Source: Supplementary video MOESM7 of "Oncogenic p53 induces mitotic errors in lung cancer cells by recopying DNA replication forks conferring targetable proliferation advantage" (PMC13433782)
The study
The authors work with human lung cancer cell lines that carry mutant or wild-type p53, deplete p53 in some of them with shRNA, and study DNA replication, cell division and tumour growth.

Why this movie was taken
It belongs to a set of live recordings comparing cell division in mock-depleted (shCT) and p53-depleted (shp53) cells and in lines with wild-type p53. This one shows H1975 cells, whose own p53 is the R273H mutant, depleted of p53 (label "H1975 shp53"), with no drug mentioned. The cells stably express GFP-tagged histone H2B (green), which marks chromatin. There are two panels of the same field: green fluorescence alone on the left, and green over what appears to be a transmitted-light image on the right (the paper does not describe the layout). Spinning disc confocal; the figure legend gives 5 min per image, the methods 3 min, so the interval is unsure. 27 frames; no clock or scale bar visible in the frames shown.

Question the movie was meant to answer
How does the chromatin of a p53-depleted H1975 cell behave as the cell enters and leaves mitosis, and what do the nuclei look like afterwards?

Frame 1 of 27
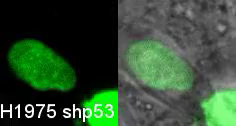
The H1975 cell in the centre is still in interphase, its genome decondensed inside an intact nucleus. H2B-GFP is built into nucleosomes, so its signal maps the chromatin: here it fills a smooth-edged oval almost evenly, with only fine grain and a few small brighter foci, and no separate chromosomes or threads. The transmitted-light view supports this, because the cell around the nucleus is still spread rather than rounded up. The shallow dent on one side of the nucleus is a modest irregularity, common in cancer cells, and says little about damage.

In a normal division, condensin compacts the replicated chromosomes, the nuclear envelope breaks down, and spindle microtubules align the chromosomes at the metaphase plate. The spindle checkpoint delays anaphase until kinetochores are attached; separase then cuts cohesin, and sister chromatids move into two daughter nuclei. Unreplicated DNA or faulty attachments can leave bridges, lagging chromosomes or micronuclei.

H1975 cells carry p53 R273H, which binds DNA poorly, and here that mutant protein has been depleted. The movie asks whether chromatin segregates cleanly without it. The cell may be in G2, but H2B alone cannot show that. The neighbour's signal is saturated, probably from higher reporter expression or compaction, so its stage is unreadable.

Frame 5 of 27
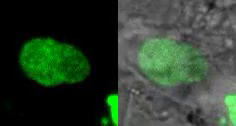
The H1975 cell has still not entered mitosis four frames later (about 12 to 20 min). Its nucleus is being reshaped while its chromatin stays enclosed and decondensed. H2B-GFP looks slightly more granular but shows no threads or separate chromosomes, and the cell has not clearly rounded up. The coarser grain could be the first condensin-driven compaction of prophase, but it is too weak to call.

The nucleus has become shorter and plumper. The dent on one side has grown shallower, and a shoulder on the opposite side now gives it a two-lobed outline. Such changes within minutes show a deformable nucleus, probably pushed by cytoskeletal forces or by a perinuclear organelle such as the centrosome; this is not chromosome segregation. The smaller lobe has looked dimmer since frame 2, perhaps because it tilts out of the confocal plane or holds a chromatin-poor nucleolus, so the dimming does not show DNA loss. Whether the lobing reflects p53 depletion cannot be judged from this cell alone.

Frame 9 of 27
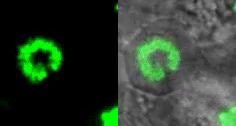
The H1975 cell has entered mitosis and reached prometaphase, its condensed chromosomes now arranged in an open ring. Condensation starts gradually: H2B-GFP is already patchier and brighter along the nuclear rim in the first frame of this interval, and the cell edge rounds up over the next two. The chromatin then breaks into clumps with dark gaps and a ragged edge, and within one more frame (3 to 5 min) both lobes collapse into the compact ring, whose section is about 40% smaller. The nuclear envelope therefore probably broke down around that last step, though no envelope marker shows it.

In other human cells, dynein and microtubules gather early prometaphase chromosomes into such a rosette (PMC5832872), so the hollow probably holds spindle microtubules seen near end-on. In some lines an actomyosin network around the nucleus also squeezes chromosomes inward just after breakdown (PMC13258745); whether H1975 uses it is unknown. The deep cleft before collapse fits a centrosome and dynein pulling in the envelope, and the ring's gap lies on the same side. That gap may be chromosomes not yet gathered, or out of the plane. No separate fragments are visible here, and nothing yet marks entry as abnormal.

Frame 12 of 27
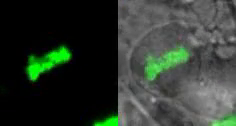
The H1975 cell is now building its metaphase plate: within 9 to 15 min the open chromosome ring has become a compact bar, with cytoplasm on both sides for the spindle poles. H2B-GFP first shows a wider ring with faint chromatin in its gap, favouring the earlier out-of-plane explanation. One frame later the ring breaks into bright clumps with dimmer signal across its centre, and the bar appears in the next frame.

This speed probably combines two processes: the spindle turns from near end-on to lying in the image plane, so the ring is seen from the side, while kinetochore microtubules and motors such as CENP-E move chromosomes to the equator. Neither spindle nor motors are labelled.

Alignment looks incomplete. A small chromatin spur projects toward one pole at one end of the plate; it may be late-congressing chromosomes, long arms, or part of a tilted ring. Sister chromatids have not visibly separated.

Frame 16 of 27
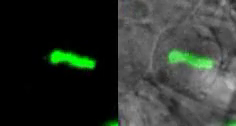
The H1975 cell has completed its metaphase plate and is holding it without separating its sister chromatids. The spur joined the plate within one frame, so it was probably late-congressing chromosomes or the edge of a tilted ring, not a lasting attachment failure. H2B-GFP then stays in a single narrow bar for 9 to 15 min, with no chromatin visible at either pole. An opposed pull on paired kinetochores, resisted by cohesin, would keep it there. The spindle checkpoint may still be active, since alignment does not prove that every kinetochore is attached.

The plate turns steadily in one direction, by roughly 40° since it first formed, inside a cell that was already round. This fits cortical dynein pulling on astral microtubules to orient the spindle, although the whole cell may also be turning.

One end of the plate looks thicker and the bar has bent slightly, perhaps from uneven pulling or tilt. A speck beside that end is too faint to call a stray chromosome. So far, p53 depletion has not visibly prevented alignment in this cell.

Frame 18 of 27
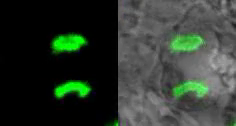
The H1975 cell has passed the spindle checkpoint and split its genome: within one 3 to 5 min interval it goes from an intact plate to late anaphase. In its last intact frame the plate has swung back by about 10°, so its turning was not one-way and the spindle was probably rocking about its final axis. From first bar to last intact plate, it spent about 15 to 25 min. The abrupt switch fits APC/C activation, which destroys securin and cyclin B and frees separase to cut cohesin all along the chromosomes.

The two H2B-GFP masses lie about one plate length apart, and the cell has lengthened along the spindle. Shortening kinetochore fibres and spindle elongation probably both contribute. One mass curves around its pole, as expected when kinetochores converge there; the other shows a dimmer centre, probably a similar ring seen tilted.

No chromatin bridge or lagging chromosome is visible, and the earlier speck is gone. A faint tag trailing toward the midzone is probably a late chromosome arm. Histone-free ultrafine bridges or out-of-plane fragments would be missed, and no completed furrow is clear yet.

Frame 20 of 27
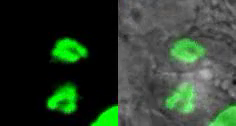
The H1975 cell has gone from late anaphase into telophase and is dividing its cytoplasm. One frame after the masses separated, transmitted light shows two rounded daughters with a waist between them; by the current frame a boundary runs across the midzone. This fits RhoA-driven actomyosin constriction, though abscission is not visible.

The H2B-GFP masses have nearly stopped separating, so poleward movement is largely over. One arch first curls tighter around its pole, then becomes an irregular triangle with a hollow; its sister opens into a ring with a dimmer centre. Such hollows are common where chromosomes gather around a spindle pole, and turning of the daughters probably exposes them. Nuclear envelope reassembly may have begun, but it is unlabelled, and the chromatin still looks compact.

The triangular mass extends a dimmer lobe toward the midzone, perhaps from tilt or trailing arms. No bridge or separate chromatin body is clear; the tag on its sister and a nearby speck are too faint to call micronuclei.

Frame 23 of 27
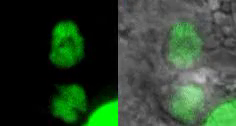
The two H1975 daughters are leaving mitosis and rebuilding interphase nuclei, but not in the same way. In the daughter nearer the bright neighbour, the hollow triangle becomes a broad, dimmer, jagged nucleus within one frame, holds that size for another, then narrows so that its optical section is about 15% smaller. Its sister stays a compact ring in the first frame, then swells over the next two into a dimmer oval. H2B-GFP dims as the chromatin spreads, as expected when mitotic phosphorylation is reversed and condensin activity falls. The sister's swelling probably also reflects import into resealed nuclear envelopes, which are unlabelled. Because the jagged nucleus loses area and brightness together, part of its chromatin has probably turned or moved out of the confocal plane, so its early broadening is weak evidence that it decondensed first.

Neither nucleus is smoothly shaped. One keeps deep notches and a faint wisp facing its sister; the other keeps a dark central gap, perhaps a hole left around the spindle pole or a re-forming nucleolus. The earlier tag lies where the oval nucleus shows a dim lobe in the middle of the interval, and that lobe then evens out, so the tag probably merged in. No continuous bridge or separate micronucleus is visible. This lobing could be temporary, and one cell cannot link it to p53 loss.

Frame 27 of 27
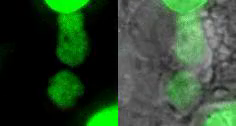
The two H1975 daughters are settling into early G1, and their nuclei end up differently shaped. The daughter whose nucleus was notched smooths it over 9 to 15 min: its clefts fill and the wisp facing its sister shortens, then merges in. H2B-GFP now fills a dim, nearly round nucleus with one blunt bump. Lamina assembly and further chromatin decompaction probably drive this, so most of that lobing was temporary; net swelling is not evident, because its optical section ends no larger than when it was notched.

The sister instead lengthens, with a brighter, narrower lobe and a shallow waist; its hollow shrinks to a small dark spot, probably a closing gap or nucleolus. The lobe's end now meets a saturated neighbouring nucleus that has just come into view, so this contact is probably overlap or glare, not a chromatin bridge.

The sister nuclei draw closer, mostly in the last two frames, probably through cytoskeletal forces as the daughters rearrange. The gap between them stays free of visible chromatin, with no clear micronucleus. In this one cell, segregation looks grossly clean without p53, though one daughter nucleus remains misshapen.

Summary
H2B-GFP marks the chromatin of one p53-depleted H1975 cell through a whole division. Times are from frame 1, at 3 to 5 min per frame. The interphase nucleus first changes shape. Its chromatin then condenses and collapses into a prometaphase ring by frame 9 (24–40 min), probably around a growing spindle. The chromosomes form a plate by frame 12 (33–55 min), and the plate turns by about 40°, then swings back by about 10°, while sister chromatids stay joined. By frame 18 (51–85 min), 27–45 min after the ring, the chromatids have separated within one interval. This fits APC/C activating separase once the checkpoint is satisfied. The cytoplasm is dividing by frame 20 (57–95 min). The daughters then decondense their chromatin and reach an early G1-like state by frame 27 (78–130 min): one nucleus swells steadily, while the other broadens at once, then narrows and smooths. Spindle, kinetochores, nuclear envelope and p53 are unlabelled, so their roles are inferred from other work.

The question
The chromatin of this p53-depleted cell condenses, aligns and separates into two masses without a visible bridge, lagging chromosome or clear micronucleus. Frames 9, 12 and 16 show entry and alignment, frame 18 segregation, frame 20 telophase and frames 23–27 the daughter nuclei. One daughter ends nearly round; its sister is elongated with a shallow waist, its far end hidden by a saturated neighbour. In the companion shCT movie, a dividing H1975 cell instead leaves a small chromatin body beside one daughter from the first frame with separated masses, and its other daughter nucleus carries a protrusion. That contrast fits other work in which p53 R273H raised micronucleus frequency after doxorubicin in another lung cancer line (PMC12589595). It is still one cell against one, so the movies illustrate a difference without measuring it. Ultrafine bridges, out-of-plane fragments and small chromosome-number errors would be missed. The question is answered clearly for the gross behaviour of this cell, but only partly overall.

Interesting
First, the sister nuclei rebuild differently: around frames 21–23, one broadens at least a frame before the other but then loses about 15% of its section as the other keeps swelling. Unequal envelope resealing or import is possible, but tilt and focus explain the later shrinkage more simply. Confidence is high for the difference in section, low for the cause. Z-stacks with lamin and an import reporter, across many sister pairs, would test it.

Second, the nucleus becomes lobed before mitosis, and its cleft lies on the side where the prometaphase ring later has a gap. A centrosome with dynein may indent the envelope and bias where chromosomes gather. Confidence is low, because the gap may be out of plane. Labelled centrosomes and lamin, with brief dynein inhibition, would test it.

Third, the sister nuclei draw together in the last frames while one stays elongated. Respreading or crowding by neighbours could deform it; a histone-poor tether is possible but unsupported. One shCT daughter also keeps a dark slit in its nucleus, so the hollow seen here need not reflect p53 loss. Confidence is high for the approach, low for the cause. Membrane and actin labels, PICH or BAF staining, sparse plating and longer imaging would separate these explanations.

